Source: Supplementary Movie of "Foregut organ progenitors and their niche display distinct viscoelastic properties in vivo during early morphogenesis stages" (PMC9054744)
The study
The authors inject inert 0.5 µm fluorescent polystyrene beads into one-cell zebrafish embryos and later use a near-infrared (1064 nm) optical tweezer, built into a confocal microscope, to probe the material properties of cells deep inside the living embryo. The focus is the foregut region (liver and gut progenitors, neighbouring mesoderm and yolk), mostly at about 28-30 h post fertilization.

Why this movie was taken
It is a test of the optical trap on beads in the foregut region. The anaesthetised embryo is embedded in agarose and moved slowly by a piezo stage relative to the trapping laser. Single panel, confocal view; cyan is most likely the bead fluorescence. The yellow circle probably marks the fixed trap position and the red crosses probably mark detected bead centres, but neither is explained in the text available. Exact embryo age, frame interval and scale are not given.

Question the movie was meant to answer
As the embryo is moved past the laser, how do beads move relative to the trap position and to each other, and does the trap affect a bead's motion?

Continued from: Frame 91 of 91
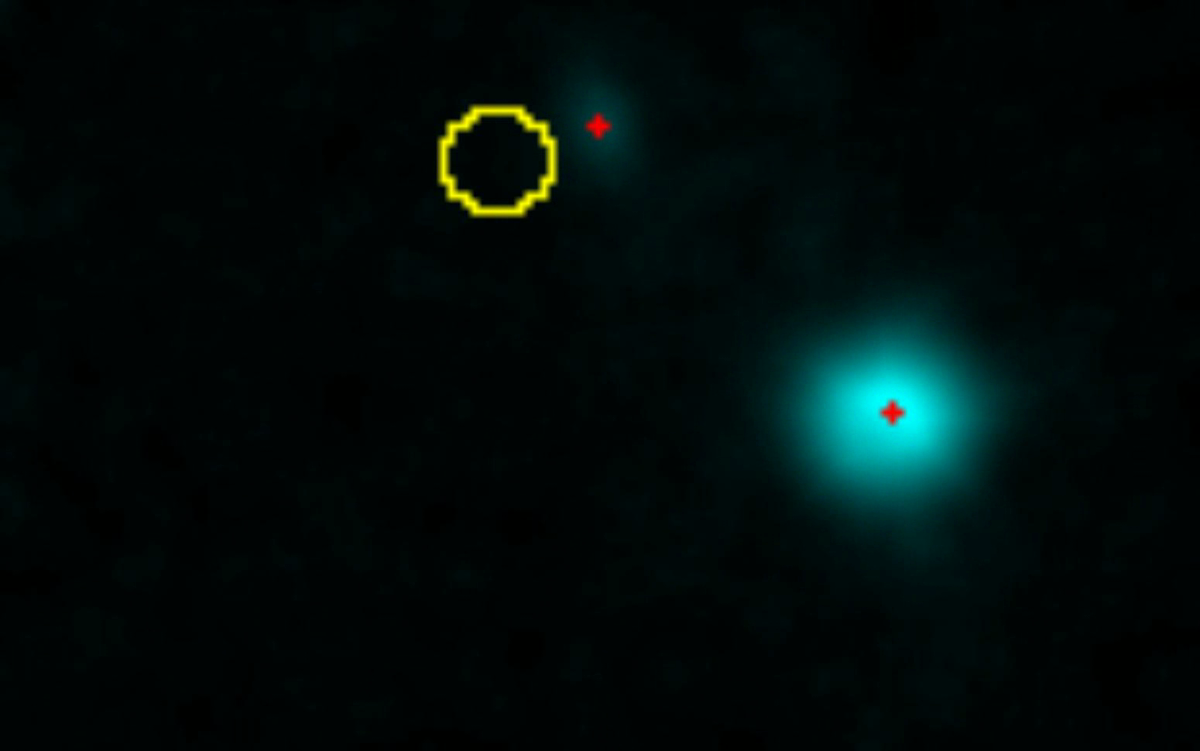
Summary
Foregut cells hold the inert beads in a crowded, viscoelastic interior, so a bead travels with the tissue unless another force overcomes local resistance. Between frames 1 and 41 the tissue carried a faint bead signal and a bright, probable clump in the same direction. They were not perfectly rigid: the faint signal lagged by about a quarter of the trap's width between frames 13 and 16, then kept pace. Between frames 41 and 45 it jumped ahead of the clump into the trap. It stayed near the centre until about frame 63 while the clump drifted on, so the lead gained on entry was used up by about frame 57 and then became a lag. It moved to the rim by frames 67–68, briefly regaining its spacing before entry, slipped back by frame 71, and from then on travelled nearly as fast as the clump, passing outside the rim by about frame 81. A lag of nearly half a trap width remained, which suggests flow, remodelling or slow recovery. The faint signal dimmed on entry and did not recover.

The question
The movie answers this partly. Both beads mostly drift together past the trap, but the faint one behaves differently near it: it accelerates inward (frames 41–45), stalls near the centre (45–63), leaves quickly (63–68), slips back at the rim (69–71) and drifts again (71–91). The clump, more than two trap widths away, shows no such sequence, although it drifts about a quarter more slowly between frames 45 and 77 than before or after. Attraction, stalling and release at the trap make transient optical trapping the best reading. Certainty is limited by one pass, one dim bead with an uncertain centre, independent relative motion before trapping (13–16), and no trap-off control. Without time, scale or trap calibration, neither force nor viscosity follows.

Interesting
1. The bead led the clump by about 0.3 trap widths on entry and lagged by about 0.45 at the end, relative to their steady spacing before entry. The lag vanished for two frames at escape, then returned. Isolated zebrafish progenitor cytoplasm is mainly elastic under slow forcing (PMC11919717), so a lasting lag would point to yielding or remodelling rather than simple elasticity. Confidence is low to moderate, since wander before entry reached about 0.25 widths and the escaping signal was faint and at one point two-lobed. Reversed passes at several speeds, trap-off controls and longer recordings would test this.

2. The two signals repeatedly changed shape together, roughly every four frames: when one elongated, the other rounded up. Whole-tissue depth motion, perhaps from the heartbeat, could explain this. Confidence is moderate for the shared change, low for its cause. Fast volumes with known timing and reversible heartbeat arrest would help.

3. The faint signal lost about a quarter of its brightness on entry and ended about 40% below its early level, while the clump lost less than a fifth by the end. The laser may push the bead axially, bleach it, or separate two unresolved beads. Confidence is moderate for dimming, low for mechanism. Z-stacks, trap shuttering and immobilised beads would separate these.

4. The clump's slower drift coincides with the time the bead was held or at the rim. The held bead may restrain nearby tissue, or the stage moved unevenly. Confidence is moderate for the slowing, low for its cause. A third, distant bead and a record of stage position would decide it.

